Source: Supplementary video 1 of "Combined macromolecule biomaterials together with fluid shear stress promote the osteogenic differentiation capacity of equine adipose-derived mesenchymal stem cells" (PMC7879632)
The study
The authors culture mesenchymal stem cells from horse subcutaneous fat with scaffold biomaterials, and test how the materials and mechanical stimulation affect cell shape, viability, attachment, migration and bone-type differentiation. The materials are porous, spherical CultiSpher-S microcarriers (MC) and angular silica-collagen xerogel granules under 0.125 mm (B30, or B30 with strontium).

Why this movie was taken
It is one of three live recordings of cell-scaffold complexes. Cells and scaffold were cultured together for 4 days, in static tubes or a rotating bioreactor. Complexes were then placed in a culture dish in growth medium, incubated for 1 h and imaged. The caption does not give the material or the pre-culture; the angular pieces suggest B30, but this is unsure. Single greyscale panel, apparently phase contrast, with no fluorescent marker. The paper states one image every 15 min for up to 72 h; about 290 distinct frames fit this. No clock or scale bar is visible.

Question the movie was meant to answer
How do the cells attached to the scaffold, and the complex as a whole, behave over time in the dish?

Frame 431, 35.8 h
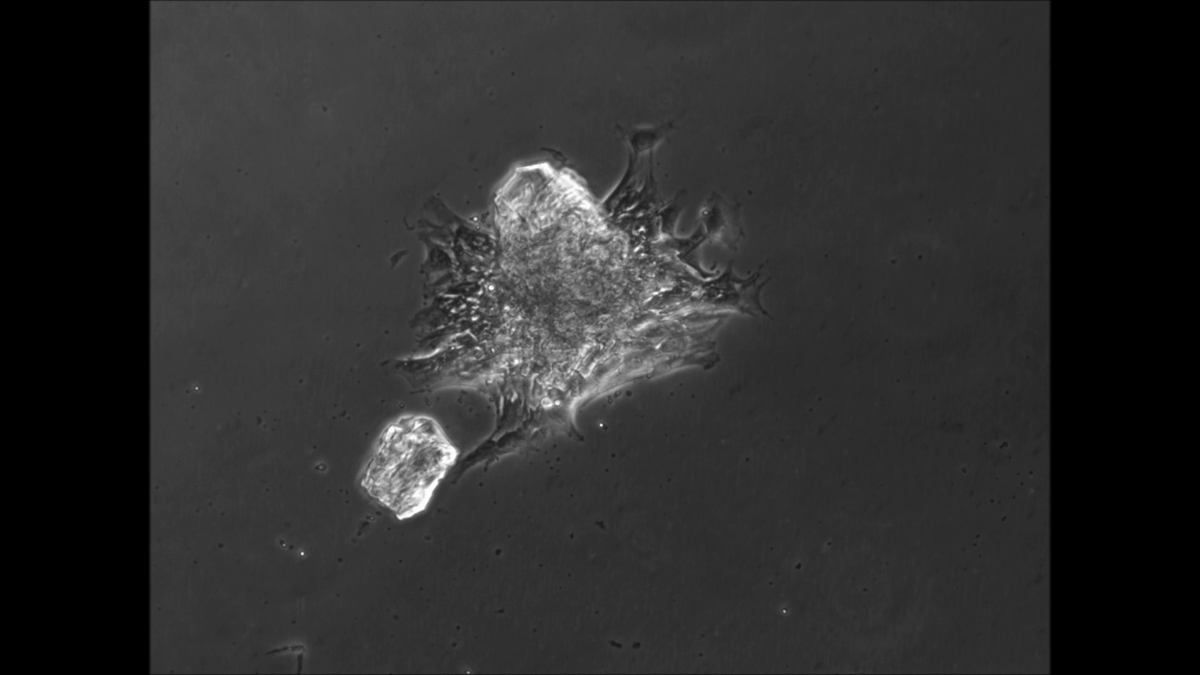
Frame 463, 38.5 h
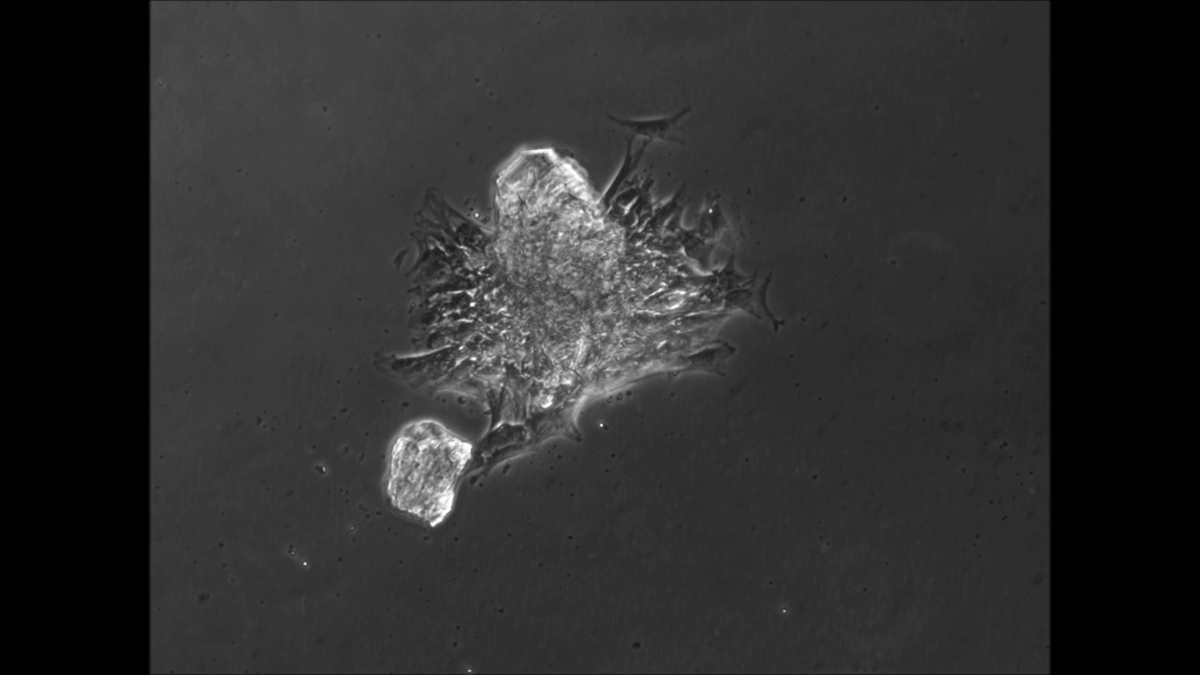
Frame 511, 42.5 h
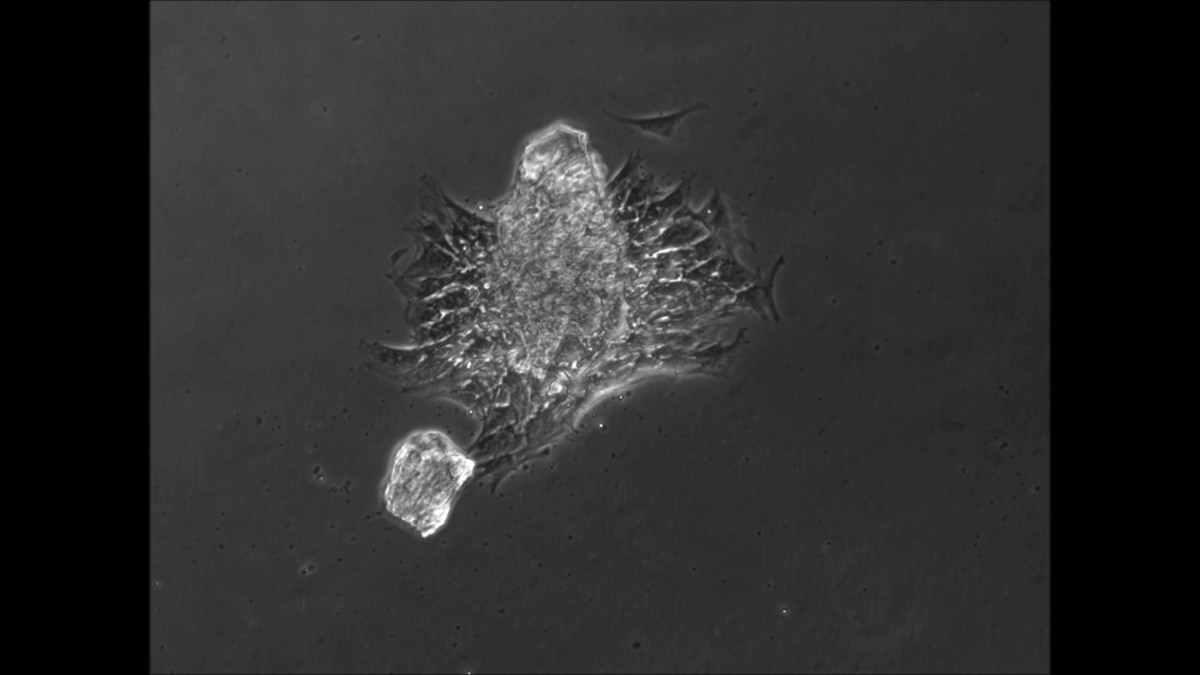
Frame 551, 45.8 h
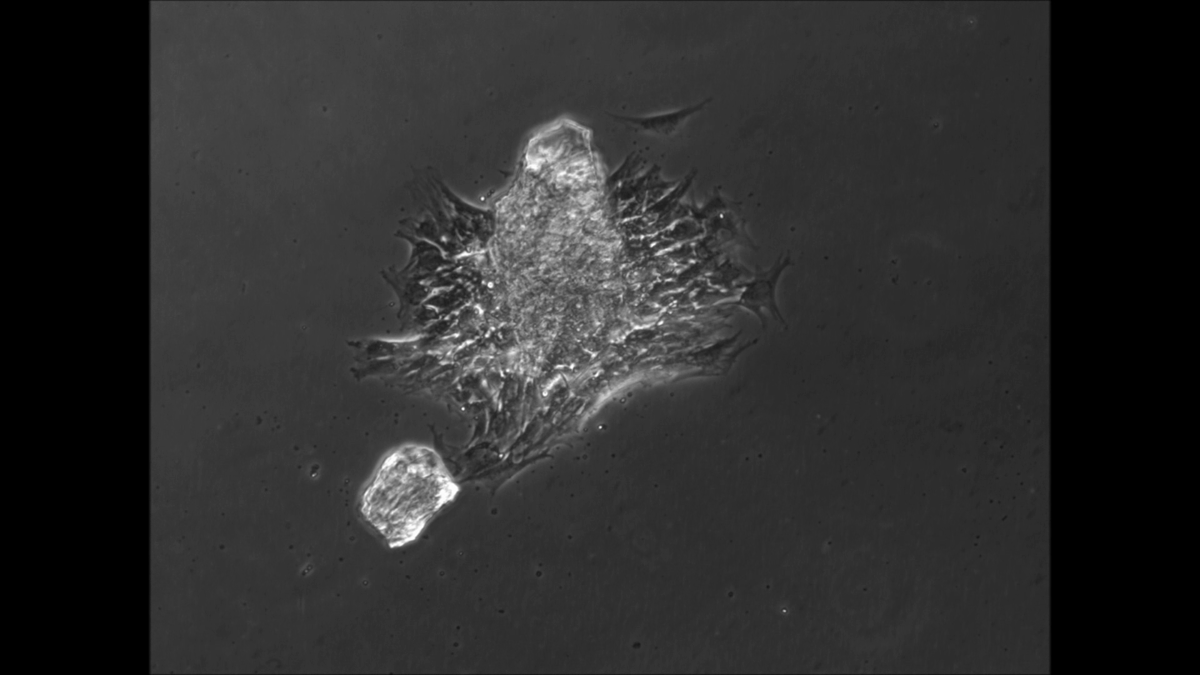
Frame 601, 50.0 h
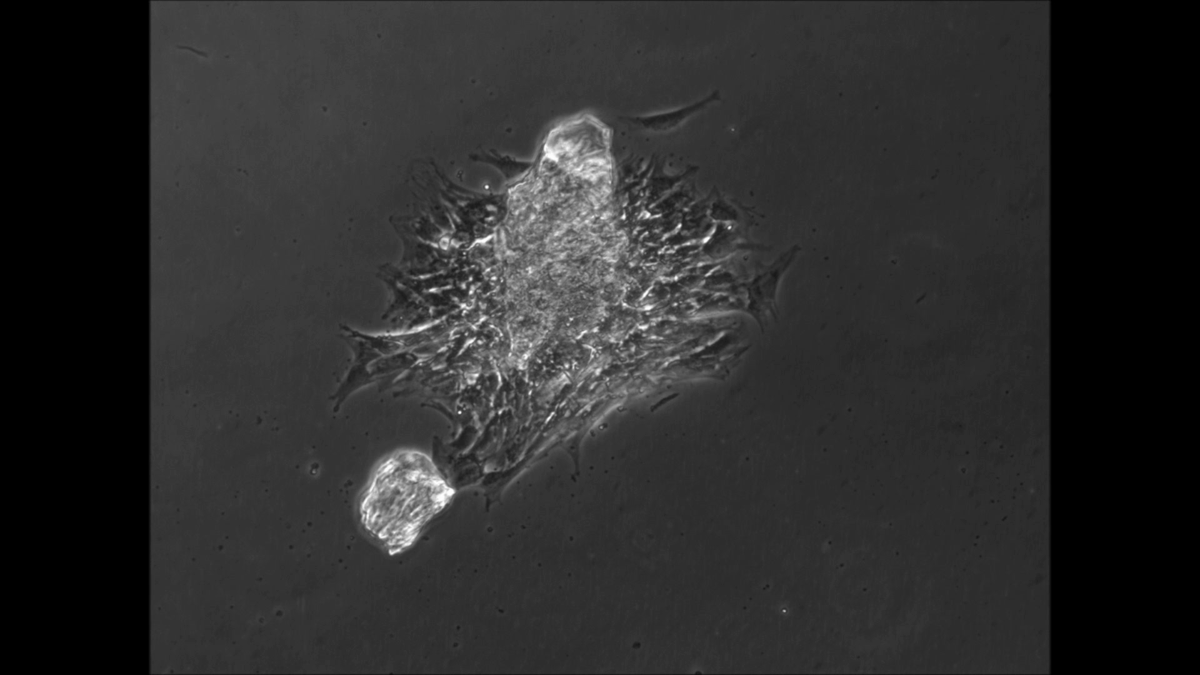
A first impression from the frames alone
A neighbouring granule breaks loose hours after contact, is pulled in, then is returned outward. Seen: the process reaches the granule by about 32 h, but the granule is still until about 36.7 h. It then moves inward abruptly, slows over about three hours and moves outward again with its corner still in contact. Inference: tension built until the granule's own hold on the dish failed, and the later reversal means the cell front carried or pushed it. This makes the granule an accidental force probe and suggests that cells could collect or rearrange loose graft particles, although net retrieval fails here.

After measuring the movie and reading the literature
Loose granule jerks towards cells, then drifts back
One loose scaffold granule lay still for 36.5 hours, including about five hours after a horse stem-cell process reached it, then suddenly swung towards the cells and later moved back past its starting place; cells are the likely cause, but how they did it is untested.

What cannot be claimed comes first. There is one granule, one event and no perturbation. A test of whether the granule moves in step with neighbouring cells came out negative.

The event itself is clear. A loose angular granule lies beside a cell-scaffold complex and stays where it settled: from about 5 to 36.5 h its steps scatter by 0.09 px. A cell process reaches its lower corner at about 31-32 h, and for about five hours nothing visible happens. Between the images at 36.5 and 36.75 h the granule starts towards the cells. The fastest steps come first; it peaks 14.5 px inward at 39.75 h, having turned about 13 degrees. Its outline shrinks and its texture changes, so it also tilts or rolls. The background does not shift, and background spots are no more mobile than usual. The granule then reverses, passes its start before 44 h, lies 36 px beyond it at 52.5 h, and drifts in again. The first reader's account is right but leaves out the size of the overshoot and the second return.

What moved it? Contact precedes motion and the first motion is towards the contact, so cells are the likely movers. In the other recordings, a smaller bright body stays put until cells touch it and is then carried about: 1 of 1, in one apparently shared field. It does not repeat the jump and return.

How they moved it is open. My first analysis found strong coupling to the nearest cells, but that patch included granule pixels. With the granule masked out, the correlation is 0.01, and the nearby cells show neither recoil nor any change at the moment of release. They flow outward at about half a pixel per image before and during it. A thin process may pull without visible flow behind it, or may have crept under the edge and levered the granule off: the tip region was advancing just before onset. Two far-side specks moved at nearly the same time, so a local disturbance or unseen matrix is not excluded. Built-up tension is unproven. In the outward phase granule and cells do move the same way, but the granule is faster, and it later returns against the cell flow. 'Carried by the front' is therefore only plausible.

The source passages and Fig. 1 do not mention granule movement. Stem cells pulling free microspheres (PMC9773234) and spreading aggregates pushing particles away (PMC5691206) are known. This is one well-timed instance, n = 1.

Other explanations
1. The process crept beneath the edge and levered or tilted the granule off the dish (about 28%). For: the near-tip patch moves outward along the edge just before onset (-1.4, -1.3, -1.1 px per image; not masked, so tentative), and area and texture change. Against: corner and rear both translate inward. Can co-exist with pulling.
2. Local flow, or the granule's hold weakening with time, with cells incidental (about 18%). For: far-side specks move at nearly the same time, and granule velocity is uncorrelated with visible cell flow. Against: bulk background unaffected; the first direction is towards the contact. The specks may be tied to the granule by unseen matrix.
3. Stage drift, focus or splice artefact (under 2%): excluded by background registration.
4. Outward phase as passive elastic return: against, it passes its start by 36 px. Rolling or rocking under several attached cells not visible beneath the granule is not excluded.

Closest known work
Nearest: PMC9773234 (passages opened). Human fat-derived stem cells pull free-packed 14-20 um microspheres; 38-85 um ones allow lasting adhesion; ROCK inhibition was used. Same: cell-driven particle movement with a force threshold proposed. Differs: packed beds, smaller mobile particles, no lag, jump and return of one granule.

PMC5691206 (passages opened): states that particles above about 5 um are pushed away by the film spreading from a cell aggregate. Differs: much smaller particles, no retrieval.

PMC10049291 (passages opened): fibroblasts bridge onto 30-100 um particles; no particle tracking in the passages read.

PMC4183582 (abstract only): fusion of CultiSpher S microtissues.

Left as new: only the time course of one granule.

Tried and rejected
Velocity coupling between granule and neighbouring cells: withdrawn, because masking out the granule reduces r from 0.58 to 0.01. Cells approaching the granule at release: withdrawn, no change from baseline when masked, and weak already in a check, where the arch edge kept a steady pace. Elastic recoil of cells at release: not found. Cells leading or lagging the granule: lagged r at most 0.22. Stage drift: rejected. Dish-wide jolt: bulk spots unaffected, but two nearby specks shifted. Pure rotation mistaken for translation: rejected. A check failed on a software argument and was redone; the last search was refused because the quota was spent.

